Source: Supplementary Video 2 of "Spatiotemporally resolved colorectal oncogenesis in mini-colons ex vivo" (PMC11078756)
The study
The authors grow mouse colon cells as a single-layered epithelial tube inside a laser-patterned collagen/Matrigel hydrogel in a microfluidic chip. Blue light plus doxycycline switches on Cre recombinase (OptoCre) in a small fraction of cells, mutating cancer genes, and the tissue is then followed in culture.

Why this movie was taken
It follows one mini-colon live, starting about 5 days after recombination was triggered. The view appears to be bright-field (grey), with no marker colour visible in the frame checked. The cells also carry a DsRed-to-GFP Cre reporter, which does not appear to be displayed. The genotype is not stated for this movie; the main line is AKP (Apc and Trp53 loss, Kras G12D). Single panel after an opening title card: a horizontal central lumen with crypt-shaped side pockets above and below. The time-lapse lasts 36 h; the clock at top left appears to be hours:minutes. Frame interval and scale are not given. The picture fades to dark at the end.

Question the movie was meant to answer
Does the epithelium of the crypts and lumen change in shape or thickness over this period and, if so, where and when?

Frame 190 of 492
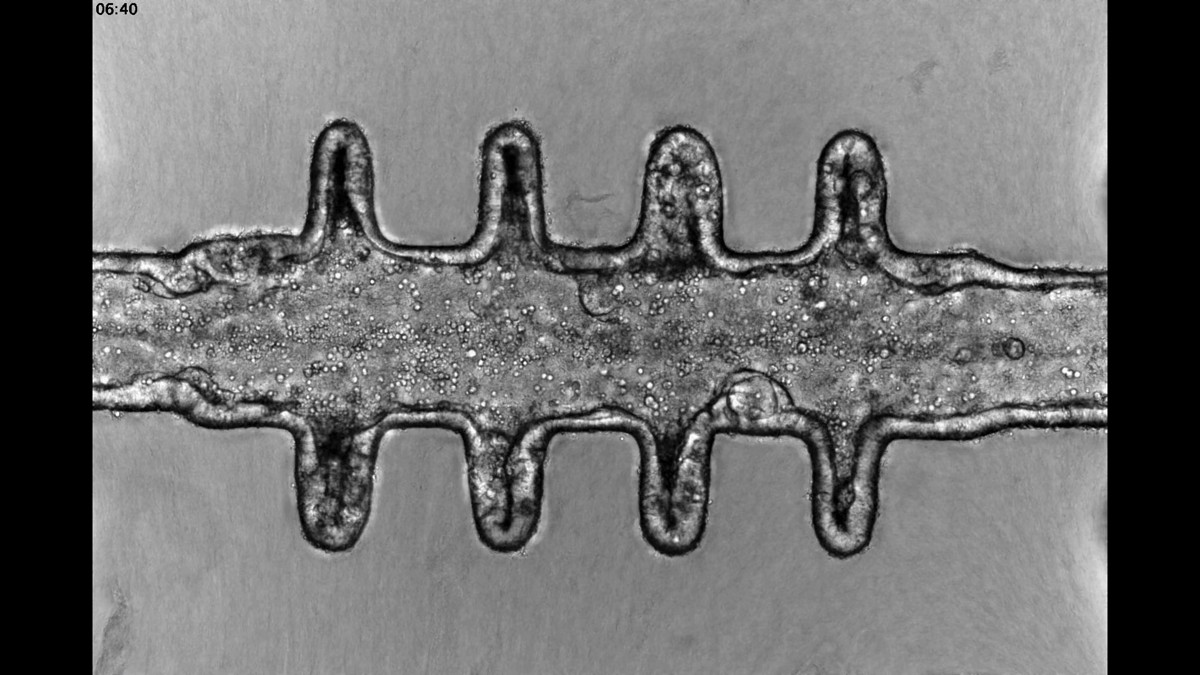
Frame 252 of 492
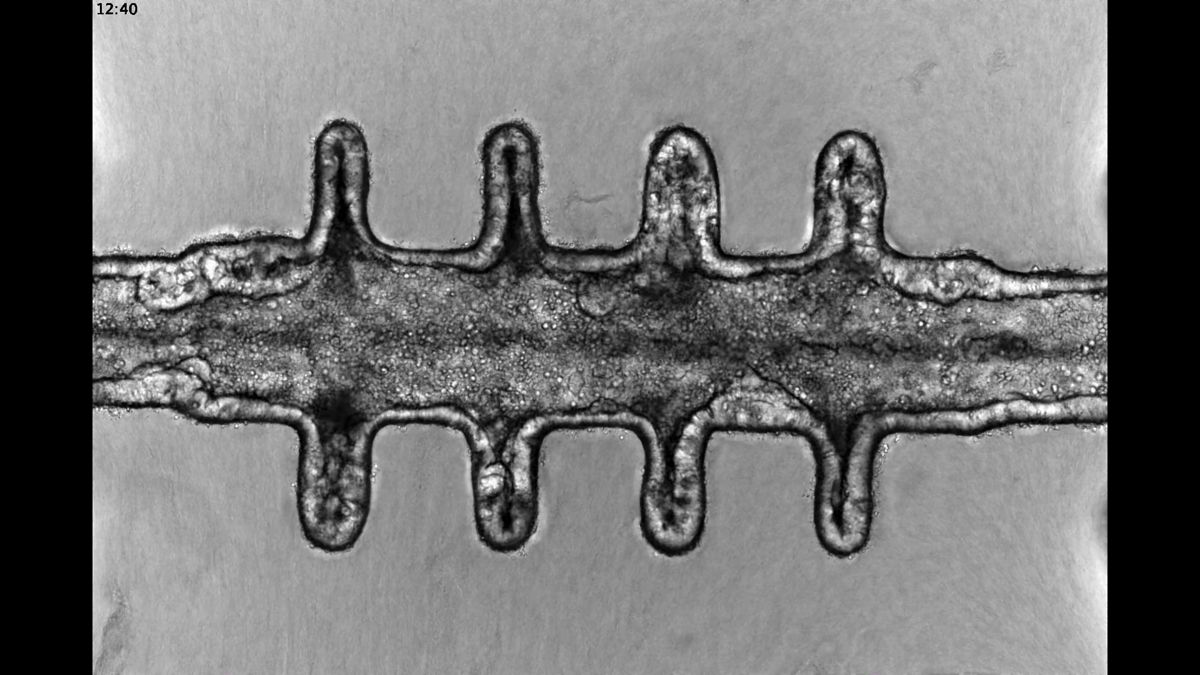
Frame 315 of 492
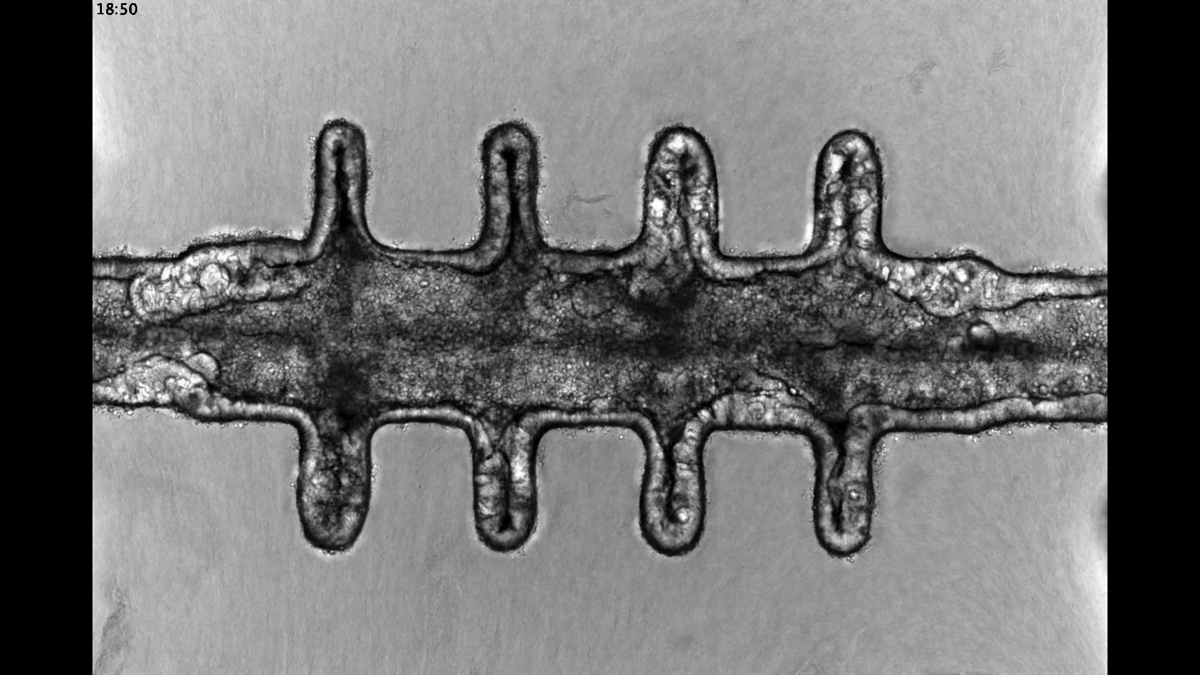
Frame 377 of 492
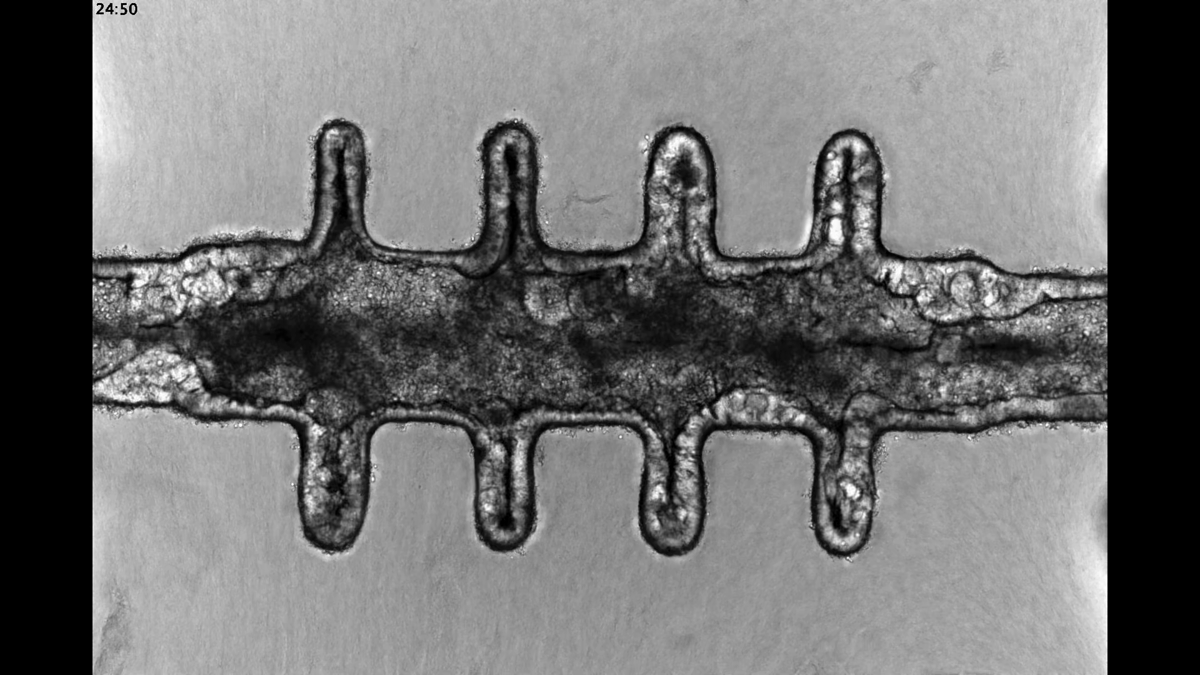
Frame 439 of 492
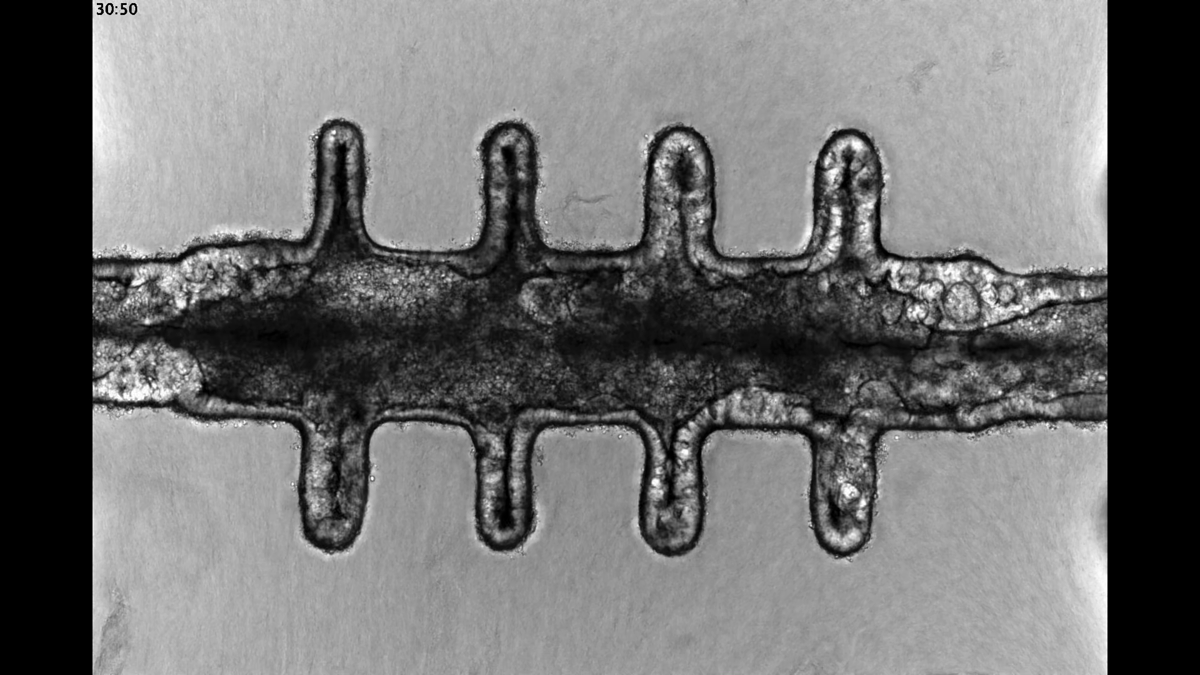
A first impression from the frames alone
Small round bodies collect on the basal, gel-facing side of the epithelium while the crypts narrow. Seen: the basal outlines of the first two upper crypts are nearly smooth at about 02:00. They carry a few granules by about 04:30-06:40 and are beaded with many small round bodies from about 14:00 onward. The gel-facing edge of the upper left lesion also becomes ragged. The notes follow only shedding into the lumen. Known: colon epithelium normally sheds apically, and altered Ras or Apc signalling can redirect extrusion basally in other epithelia. Inference: these could be basal blebs or fragments extruded into the gel, retraction remnants left as the wall pulls inward, or the first small protrusions into matrix. Because the beads also appear on evenly walled crypts that seem lesion-free, retraction remnants or a general stress response are at least as likely as invasion.

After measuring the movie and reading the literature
Specks gather outside a shrinking mini-colon wall
In one movie of one mouse mini-colon, small specks a few micrometres across become about three to four times more common just outside the wall as it pulls inward; the tracked ones lag behind the wall, but what they are and why they form is untested.

What cannot be said comes first. Nothing in this movie shows what the bodies are made of, whether mutant cells make them, or why they form. There is no uninduced movie, and the one other usable movie does not show the build-up.

What is seen is a clear change in one mini-colon. Small round bodies just outside the gel-facing wall rise from 30 to 81 per 1,000 px on the upper side and from 17 to 65 on the lower between 2.5 and 33 h; the same detector finds almost none further out in the gel. The outline is not clean at 02:00, and the bodies are visible on all 8 crypts in view, so the first reader's description is right but too local and slightly too late. Overall texture variance does not rise, so the claim rests on counting.

Meanwhile the wall recedes by a median of 5-8 px, about 7-10 um, and the first two upper crypts lose roughly a third of their width. Of 299 bodies tracked for over four hours, only 24 lay beside wall that moved at least 4 px. There the wall moved about 5 px and the bodies about 2 px; beside still wall (174 tracks) they hardly moved. Counts outside the starting outline show no net rise. This fits bodies lagging behind the wall better than an advance into the gel.

Several measurements speak against simple left-behind remnants. Only 28-38% of 410 persistent bodies appear within two hours of the wall passing, although broken tracks exaggerate lateness. Between 10% and 20% arise more than 2 px outside the starting outline. Upper wall that barely moved still doubled its count. Early near-wall texture followed the wall more than the gel. In Video 3, counts stay level (34 to 33), specks are commonest on the least-moving wall, and none of 47 new ones lies inside the starting outline.

In the paper, the passages and figures examined, including Fig. 1 and Extended Data Figs 2, 3 and 10, report luminal shedding and a stroma-dependent invasive front, not these bodies. Fig. 3 and several Extended Data figures were not opened. The nearest opened paper describes whole mutant cells leaving basally; organoids of similar genotype do not invade collagen unaided.

I put retained basal material at 45%, active basal shedding at 33%, optical effects at 12%, invasion at 5% and simple uncovering at 5%.

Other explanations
1. Active basal blebbing or shedding by stressed or dying cells, about 33%. For: late births, rise on slow-moving wall, births 4-4.5 px from the wall, specks on the least-moving wall in Video 3. Against: larger fold rise where the wall recedes in Video 2; tracked bodies lag the wall.
2. Optical effect or other focal planes as the main cause, about 12%. For: Methods describe extended-depth-of-field processing of bright-field images, not stated for this movie; dark rim with bright halo. Against: tracks up to 26.7 h and almost no far-gel detections. The far-gel region lacks the rim, so it does not fully control for edge effects.
3. Invasion or protrusions into matrix, about 5%. For: 10-20% of births lie >2 px outside the starting outline; Apc/Ras cells can exit basally. Against: no net rise outside it, and round unconnected bodies.
4. Pre-existing bodies merely uncovered, about 5% as the sole cause; can account for at most the 28-38% early births.
Whole-cell extrusion is unlikely because the bodies are about 3 px, roughly 4 um (estimate).

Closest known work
Nearest opened: PMC10624923 (passages): Apc-Min/RasV12 intestinal cells exit basally as whole cells, in tissue and organoids. Same: gel-facing side, related genes. Differs: labelled whole cells; here small unlabelled bodies.
PMC8897192 (opened, passages): Apc/Kras/Trp53-altered organoids do not invade type I collagen without TGF-beta. Consistent with no net advance; no such bodies in the passages read.
PMC9786993 (abstract only): migrasomes left on retraction fibres by migrating cells; similar idea of material left behind, different cells, identified there by their structure.
PMC6030118 (abstract only): centrosome defects sensitise epithelia to basal extrusion of damaged cells.
Six searches of open titles and abstracts found no report of such bodies around a scaffolded intestinal tube. Left as new: only the descriptive time course in one mini-colon.

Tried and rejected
Texture variance near the wall stayed flat (0.07) while spot counts rose, so the build-up rests on the spot detector. Far-gel variance returned no value; only far-gel spot counts were used. Patch matching of texture to wall-fixed or gel-fixed frames was mixed and early on favoured the wall; individual tracks favoured lagging. Raw drift <=0.6 px, smoothed patches about 1.5-2 px with a few poor matches; not removed. A lumen disturbance near 31 h moves the wall back about 0.5 px with no jump in counts. Shrinkage from falling luminal pressure after perfusion is untested.

